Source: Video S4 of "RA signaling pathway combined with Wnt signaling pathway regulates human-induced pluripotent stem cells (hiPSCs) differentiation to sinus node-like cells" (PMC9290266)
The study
The authors differentiate human induced pluripotent stem cells (line U1, urothelium-derived) into heart muscle cells with small molecules that switch Wnt signalling on (CHIR99021) and then off (IWR-1). They test what later addition of retinoic acid (RA), a second dose of CHIR, or both does to the type of cardiac cell obtained.

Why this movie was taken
It is one of four videos, one per treatment group (CHIR=0, CHIR=3, RA+CHIR=0, RA+CHIR=3), taken on differentiation day 20 to look at the living cultures. This one is the RA+CHIR=3 group: RA 0.25 µmol/L on days 5-9 plus CHIR 3 µmol/L on days 5-7. Single panel, transmitted light, a circular field on black, apparently filmed through an eyepiece. No stain or fluorescent marker is described; colours are not reporters. No labels, clock or scale bar are visible in the frames supplied; frame interval, playback speed and magnification are not stated. The cell line is not named in the caption; U1 is inferred from the text.

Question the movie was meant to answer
Is there any spontaneous movement in the culture, and if so where and with what rhythm?

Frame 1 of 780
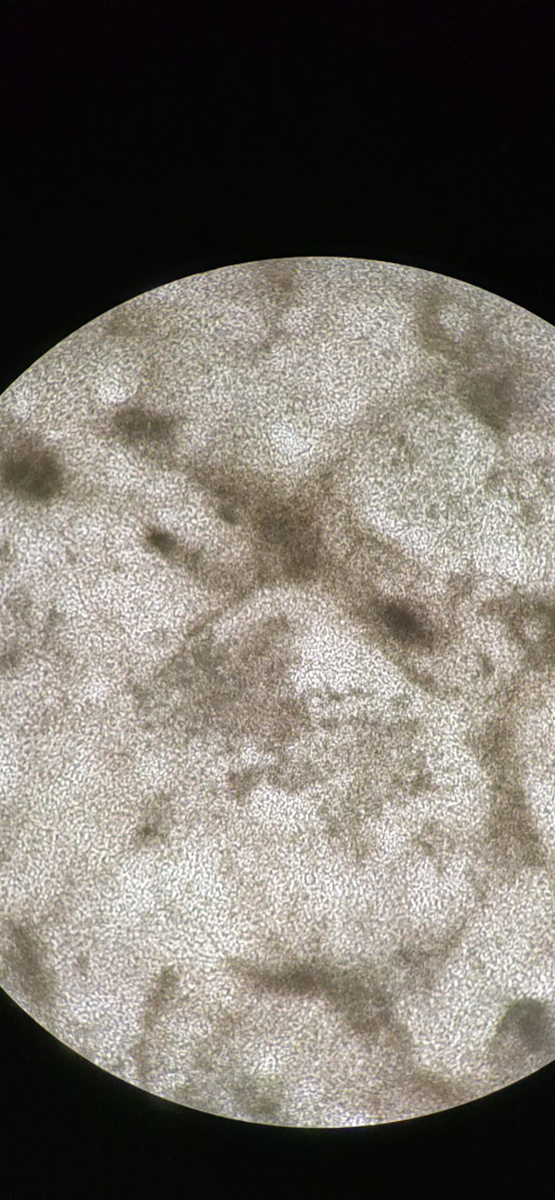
By day 20 these iPSC descendants have built a dense, uneven tissue instead of a flat monolayer. A finely grained cell sheet fills the background, and cells have piled into thick ridges and compact clumps, some of the clumps joined by the ridges. With no stain, the contrast comes mostly from thickness, so the darkest areas are probably multilayered aggregates; the picture cannot tell cardiomyocytes from fibroblast-like or epicardial-like cells.

If cardiomyocytes are present, they can beat without nerves. Membrane currents and calcium cycling from the sarcoplasmic reticulum bring a cell to threshold, calcium enters through L-type channels and triggers further release, and sarcomeres shorten. Gap junctions pass the excitation on, so a coupled patch contracts together at the pace of its fastest cells, while non-muscle cells are only tugged.

The culture received RA and renewed Wnt activation just after the first Wnt on-off cycle, when progenitors are still choosing fates. In other work, RA favours atrial or sinus venosus identities, and Wnt reactivation at about this stage has steered cells toward pacemaker-like or epicardial fates. The movie asks whether this tissue beats, where, and how regularly. One still frame shows its architecture but not its contractile state, so the ridges and clumps are only candidate beating sites.

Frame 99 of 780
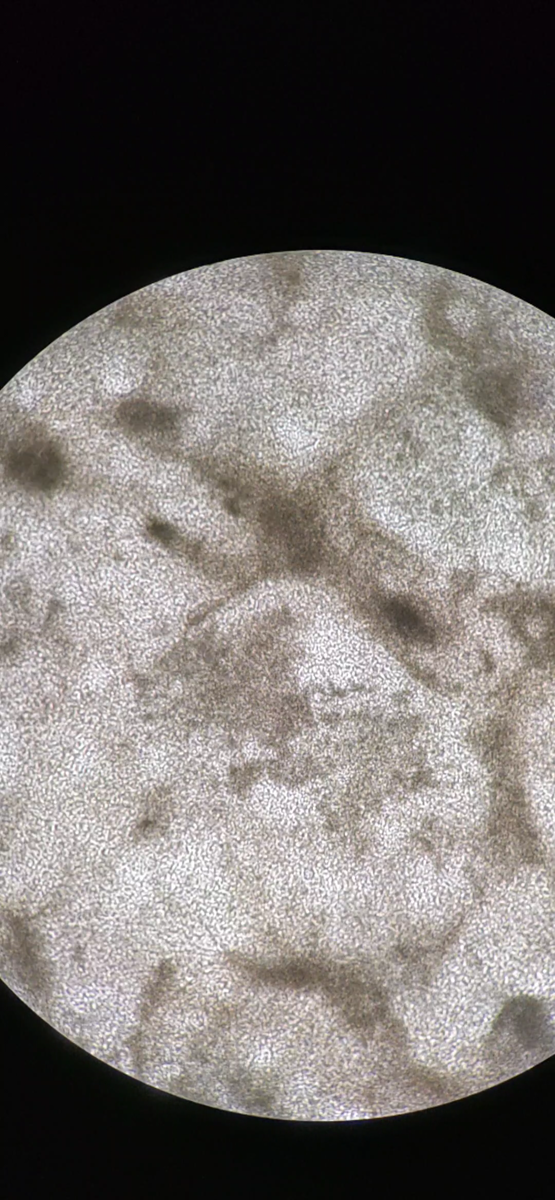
The tissue beats by itself. Six contractions pass through this interval, about 17 frames apart, apart from one gap of about 14 between the third and fourth. The thin open sheet beside the outermost dark clump shortens first and draws the arched margin and the granular patch toward it. The patch then shortens, and the sheet recoils. The cells move by up to about half a percent of the field's width, which is easy to miss in stills, but the field edge and the sheet on the far side of the central mass do not share the movement, so it is not camera shake. A slow slide of the whole field lies underneath.

Such rhythmic shortening and recoil in living tissue of this origin means working cardiomyocytes, probably cycling calcium and coupled to their neighbours. The thick clumps, which looked like the candidate sites, are nearly still or only tugged. No clock is shown; at 30 frames per second, which is unconfirmed, the rate would be a little over 100 beats per minute.

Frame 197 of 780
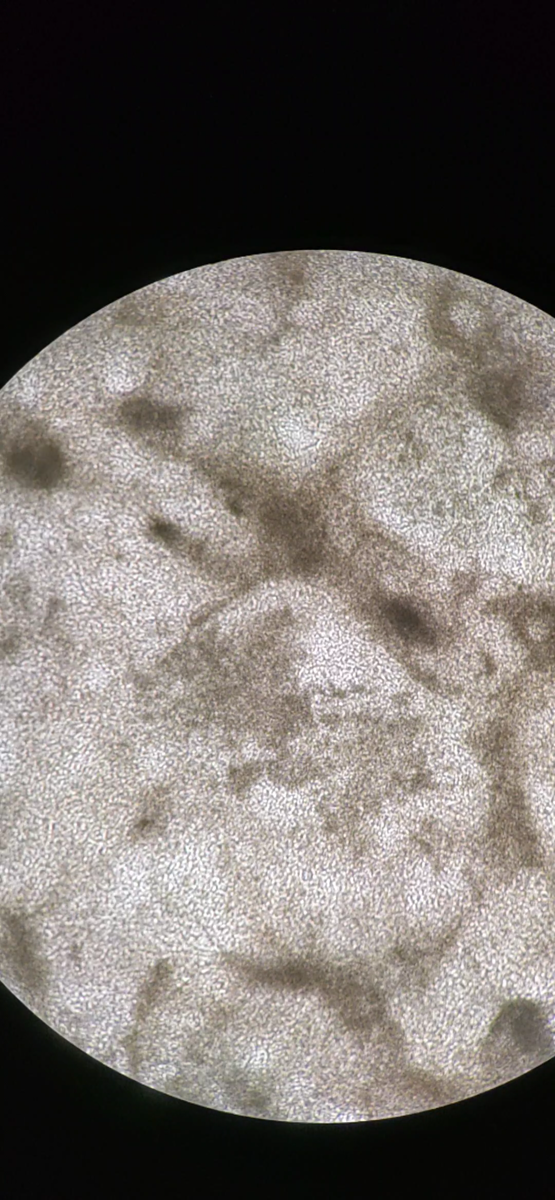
The tissue keeps beating, with six more contractions. Five come steadily about 17 frames apart, but the fifth of the six follows the fourth after only 13 to 14 frames, and the next returns to the usual interval. The early beat takes the same course through the sheet and granular patch as the others and is about as large.

A pacemaker that fires early and then waits a full normal interval has been reset, so the early impulse probably arose in, or invaded, the same driving site rather than a separate one elsewhere. A brief speeding of the calcium or membrane clock could do this, as could a second source beyond the field margin. Frames dropped by the camera could also shorten an interval, although the jump falls in the rest between beats, just as the next contraction starts. The outermost dark clump stays nearly still beside the moving sheet, so its softened look does not reflect contraction.

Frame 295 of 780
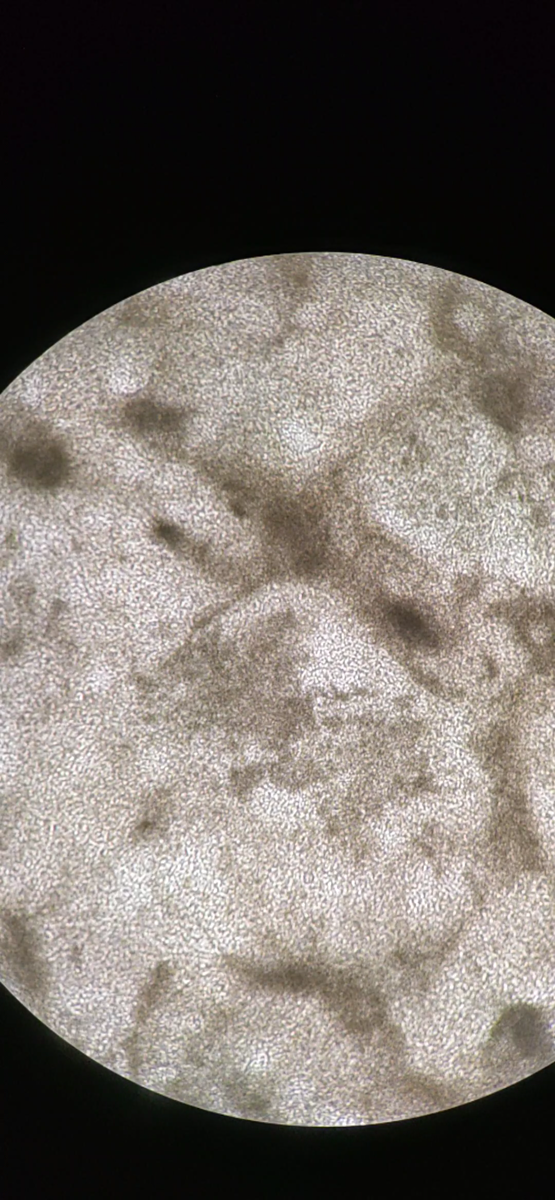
The tissue beats six times at a very steady interval of about 17 frames, and each beat crosses it as a wave. Shortening starts in the open sheet beside the outermost dark clump, reaches the granular patch about three to four frames later, then the lower sheet and the sheet near the far ridge. It ends in a second, finer-grained patch between the central mass and the curled ridge, about seven frames after the start. The field then rests for roughly a third of the cycle.

The order stays the same from beat to beat. Cells firing independently could not hold such an order, so excitation is probably spreading from cell to cell through gap junctions. In other iPSC-derived cardiomyocyte sheets, electrical activity spreads from one region while the contractions it evokes can be less ordered (PMC7511828), so the mechanical wave is only an indirect map of excitation. With no scale bar or clock, its speed cannot be given.

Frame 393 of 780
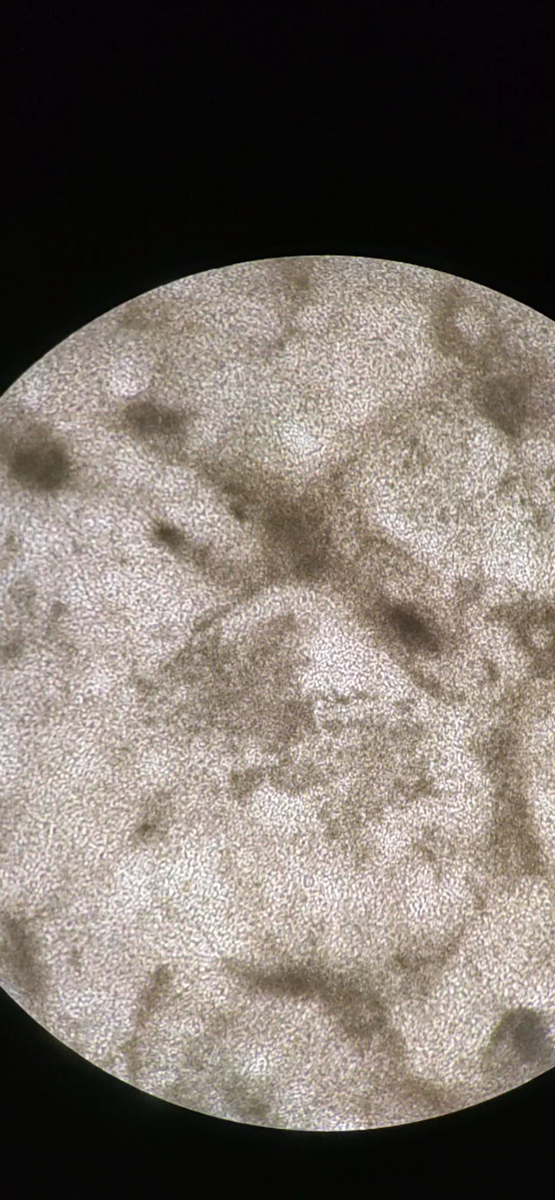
Six more beats cross the tissue. The first two are about 15 frames apart and the rest about 17, so another slightly early beat has occurred. The contraction also shows which parts are muscle and which are load. At each beat the granular patch loses about five to six percent of its area, while the central mass and the ridge running from it to the compact clump are stretched by a few percent as the sheet beside them shortens.

The ridge and central mass therefore behave mainly as a passive, stiffer strap. They may hold many non-muscle cells, or muscle layers too thick or poorly aligned to shorten the visible surface. Ahead of the wave, the granular patch is first stretched by the sheet already contracting behind it. In other work such stretch can alter cardiomyocyte excitability, but this steady order gives no sign that it triggers the beats here. The slow drift shared with the field edge remains camera movement.

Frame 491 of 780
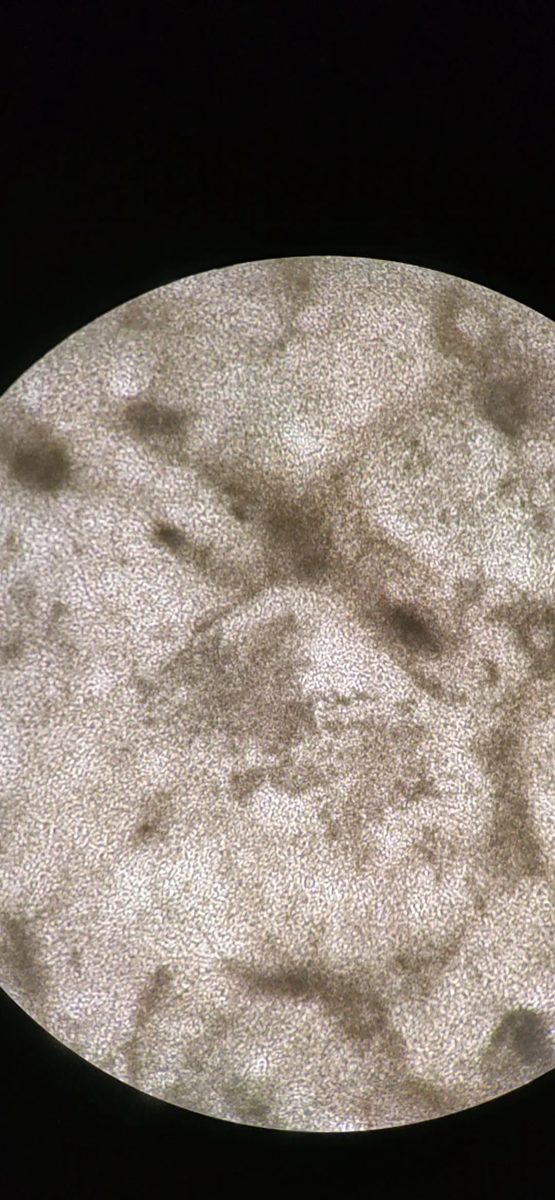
The tissue goes on beating, with six contractions in this interval. The first two are only about 14 frames apart and the others about 17. Toward the lower margin, the thin strand and the thick curved ridge test how far the pull reaches. The strand is carried toward the granular patch by about a third of a percent of the field's width late in each beat and then returns. The curved ridge moves less and is slightly stretched, and the rounded clump across the sheet hardly moves.

This gradient fits force made in the thin sheet and passed on through cell-cell and matrix attachments, fading where the tissue is thicker or better anchored. The strand is probably tugged more than it contracts, because it moves much but shortens little. The early beat is followed by normal spacing, as before, so the driving site again appears to be reset. Changes in grain and tone come and go without following the beat.

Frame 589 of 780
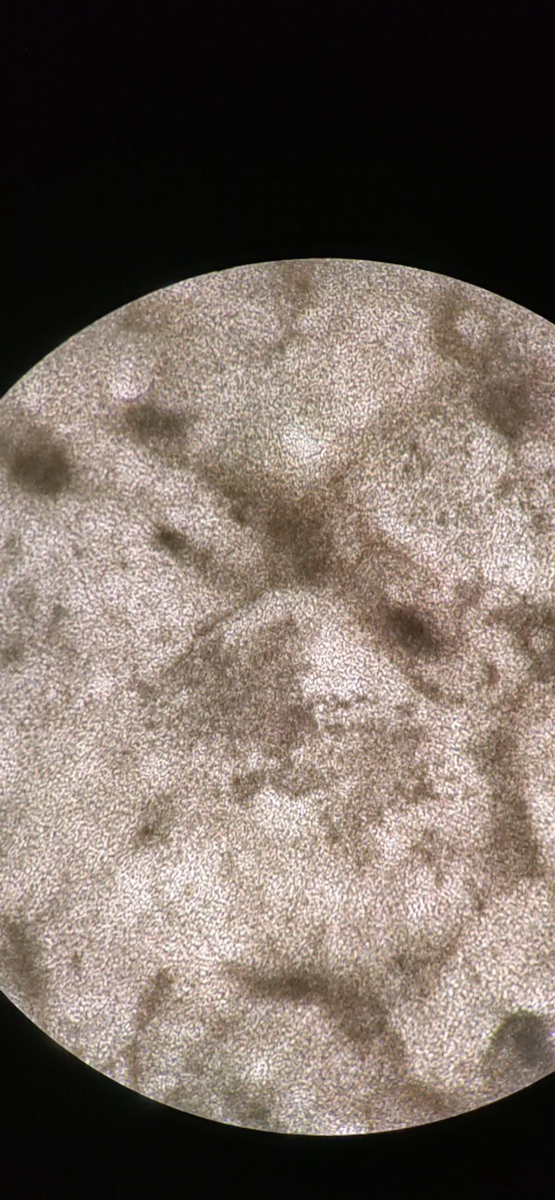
Six beats cross the tissue, five of the gaps around 17 frames and one, between the third and fourth, about 15. The compact clump beside the central mass moves with every beat, but late and toward the granular patch: its shift peaks about four frames after the first sheet begins to pull. The ragged border and the light wedge beside it are drawn along too.

The clump is thus a follower, not the site that starts the beat. Its movement could be wholly passive, and whether cells inside it also contract cannot be told from its outline. The beat is instead led by the open sheet nearer the outermost dark clump, whose true starting point may lie beyond the visible field. Slightly early beats have now come at every seventh or eighth beat, an ordered irregularity that could reflect interaction between two driving sites or periodic loss of frames in recording. The late change in tone is lighting or camera adjustment and leaves the beat unchanged.

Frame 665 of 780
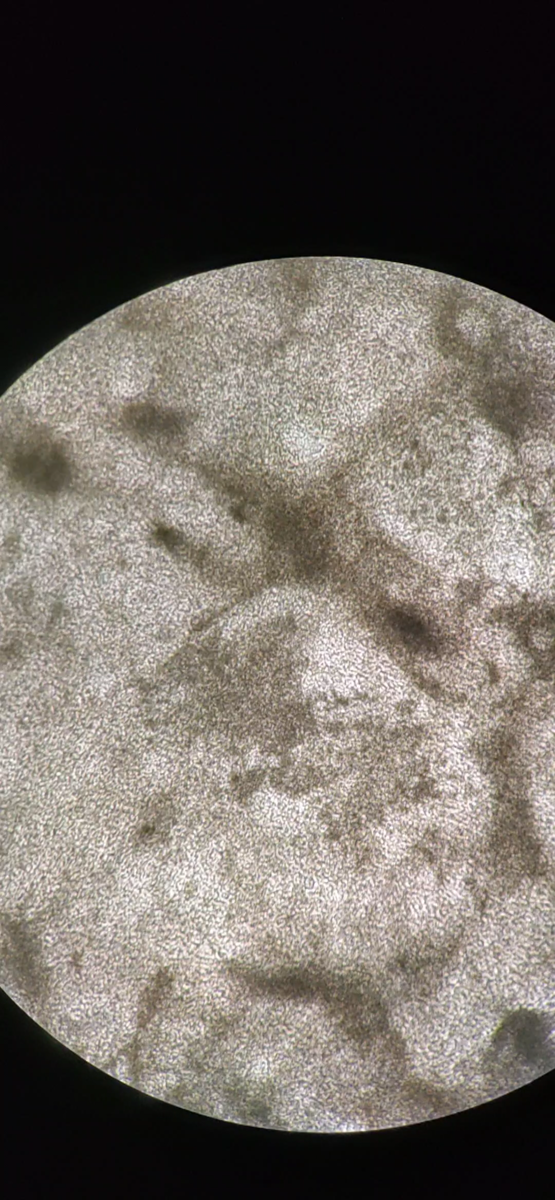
Four regular beats cross the tissue, 17 frames apart, and a fifth is just starting a little early in the open sheet beside the outermost dark clump as the interval closes. The strand near the lower margin is again pulled inward late in each beat, while the rounded clump across the sheet stays almost still.

A constant lead region bears on the pacemaker-like fate raised at the start. Pacemaker-like cells could drive the sheet with HCN current and spontaneous calcium release. In engineered tissue joining iPSC-derived sinoatrial and atrial cells, the sinoatrial end usually paces the whole (PMC9583221). But immature atrial-like or ventricular-like cells also beat unaided, so a fixed starting region does not identify its cells, and the origin may lie outside the field. HCN4, SHOX2 and TBX18 staining at the lead region, or slowing with ivabradine, would test it. The gradual tonal change is optical and does not follow the beat.

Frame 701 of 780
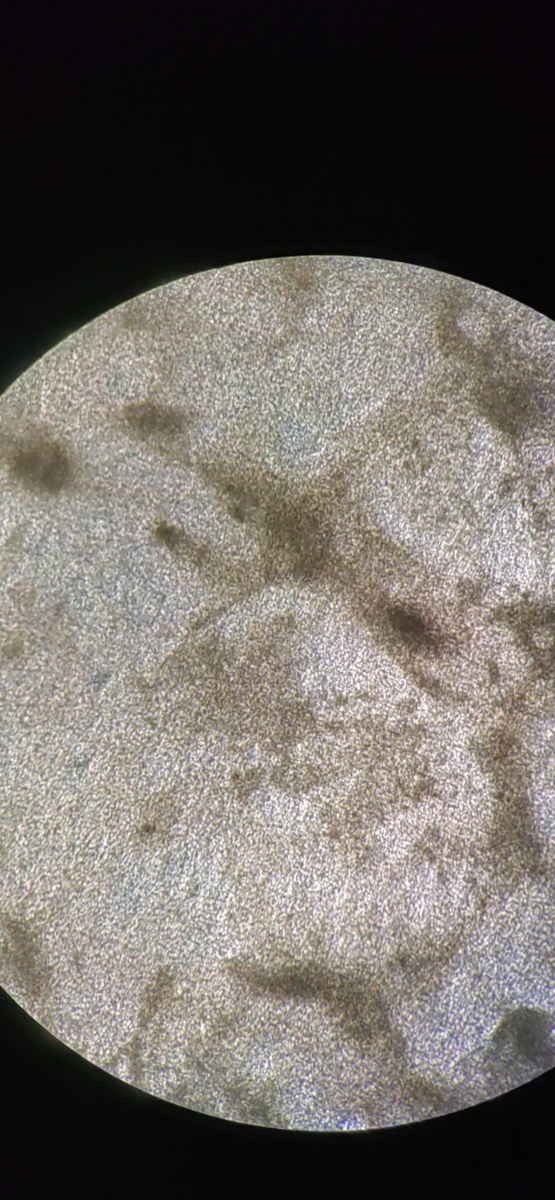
The tissue beats through this interval while its contrast changes. Two full contractions pass. The first follows its predecessor by only about 14 frames and the second comes at the usual 17, and a third is under way at the end, with the open sheet beside the outermost dark clump already shortening and drawing the granular patch toward it. The path is unchanged: lead sheet, granular patch, then the sheet toward the far ridge.

The granular patch and its ragged border fade while several clumps stay clear. The fading is gradual and does not rise and fall with the beats, so focus or tone is its likely cause, not cells thinning as they relax. If focus is responsible, the patch and clumps may lie at different heights. The patch keeps shortening strongly as it fades, so its muscle remains active and only its visibility has changed.

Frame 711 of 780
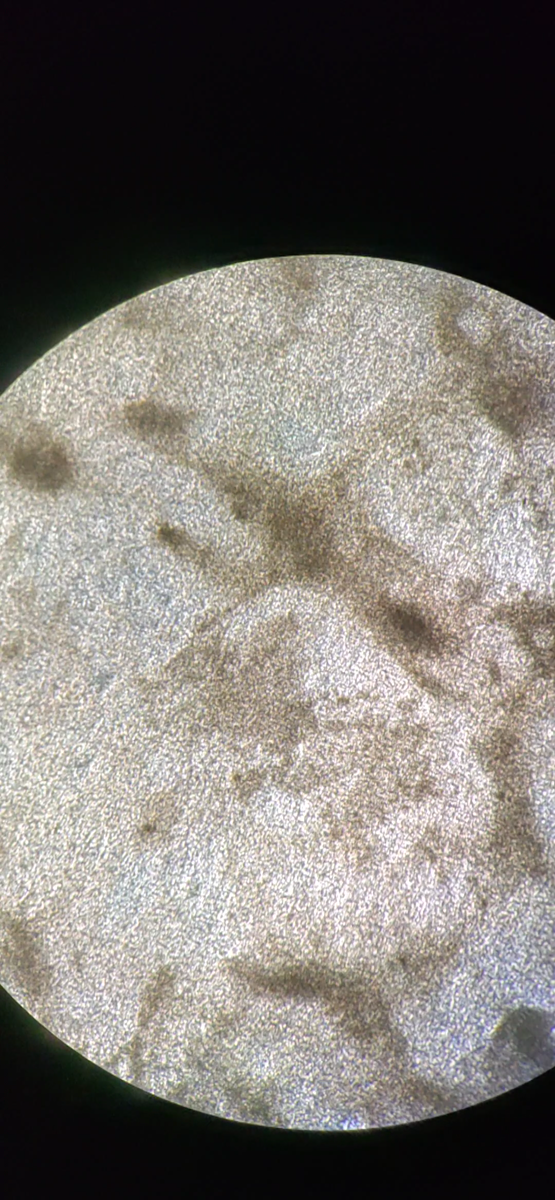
A single beat runs through the tissue in this short interval. At its start the granular patch is being pulled toward the open sheet that leads the beat. Over the next few frames the patch itself shortens and swings back, and the pull moves on to the sheet beside the far ridge and the finer-grained patch near the curled ridge. By the end almost everything has returned to rest.

The lead sheet relaxes while the far sheet is still shortening, so cells early in the path have begun to lower their calcium, probably through SERCA and the sodium-calcium exchanger, before those late in the path finish. The whole wave occupies about ten of the 17 frames in a cycle. At 30 frames per second, unconfirmed here, that would be about a third of a second. The late brightening covers moving and still tissue alike, so it is exposure.

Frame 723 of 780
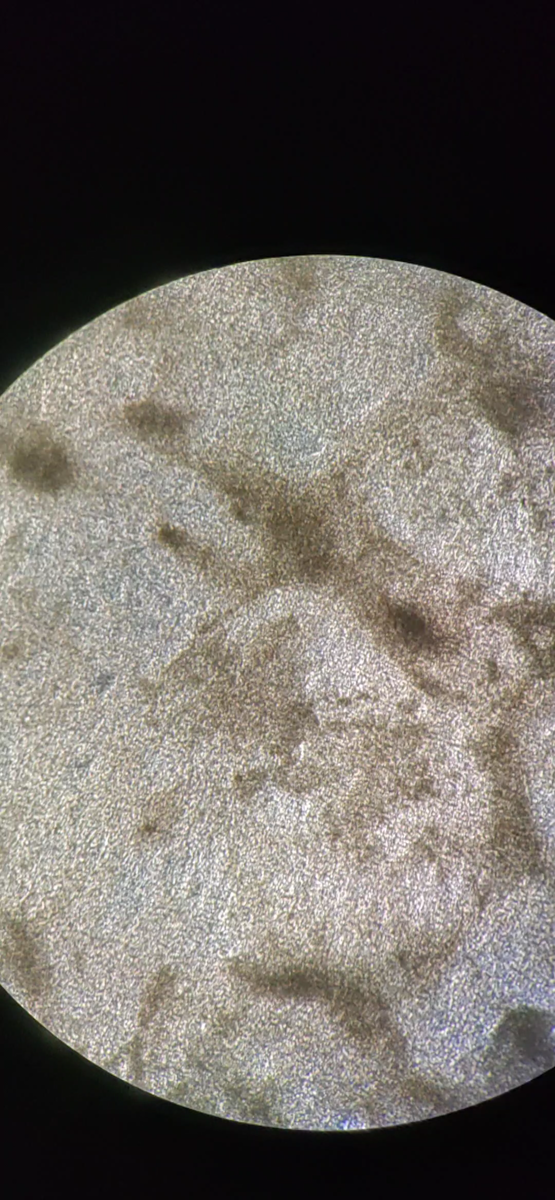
The tissue rests briefly and then begins its next beat. For the first few frames almost no cell moves, which is the gap between contractions. Then the open sheet beside the outermost dark clump shortens and draws the granular patch toward it, and by the end the patch has swung back and the wave has reached the sheet toward the far ridge. The sheet beyond the central mass stays still throughout.

The pause is when membrane potential in the driving cells must drift back to threshold. In pacemaking cells generally, HCN current, calcium leaving through the sodium-calcium exchanger and weak inward-rectifier current allow that drift; which of these dominates here is unknown. The ridge that curls around a thin patch moves only slightly, so it is dragged more than it drives. The granular patch regains contrast as the field darkens, an optical change unrelated to its movement.

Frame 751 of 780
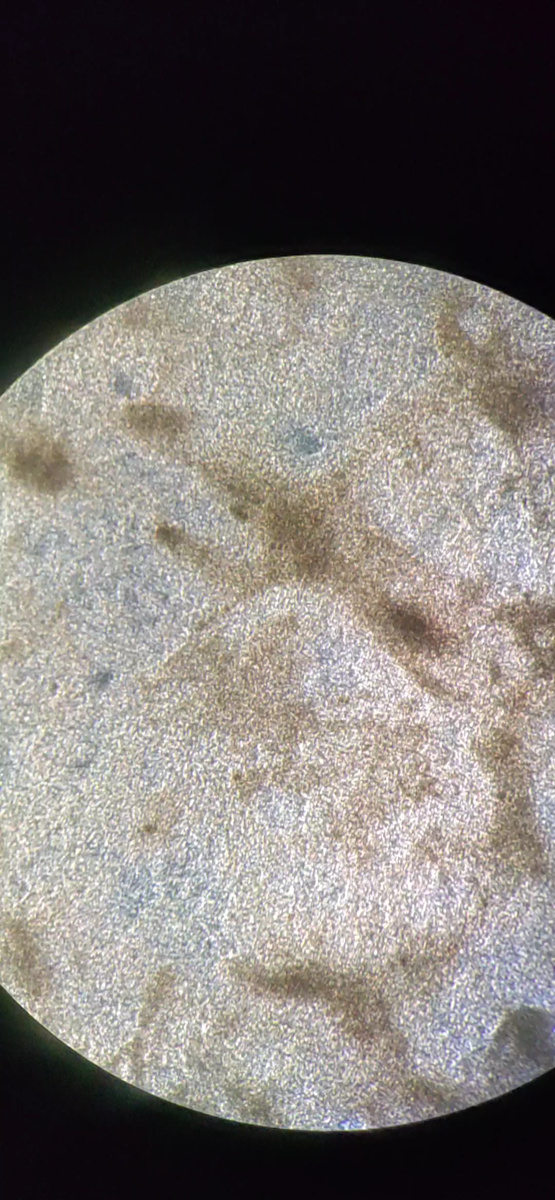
The tissue finishes one beat, completes another, and has begun a third by the end, with the usual spacing of about 17 frames. In the full beat the lead sheet, the granular patch, the lower sheet and then the sheet at the far ridge shorten in turn, as before. The thick ridge bordering the granular patch is tugged toward it and springs back, while the central mass moves little.

The repeat of the same order shows that the conducting path is stable. A circulating wave would need excitation to travel back to the start during the quiet gap; no such return crosses the visible field, and the sheet beyond the central mass stays still, so a focal source is more likely, although a loop outside the field cannot be excluded. The ragged border fades again and small spots sharpen, which is focus or tone and does not follow the beat.

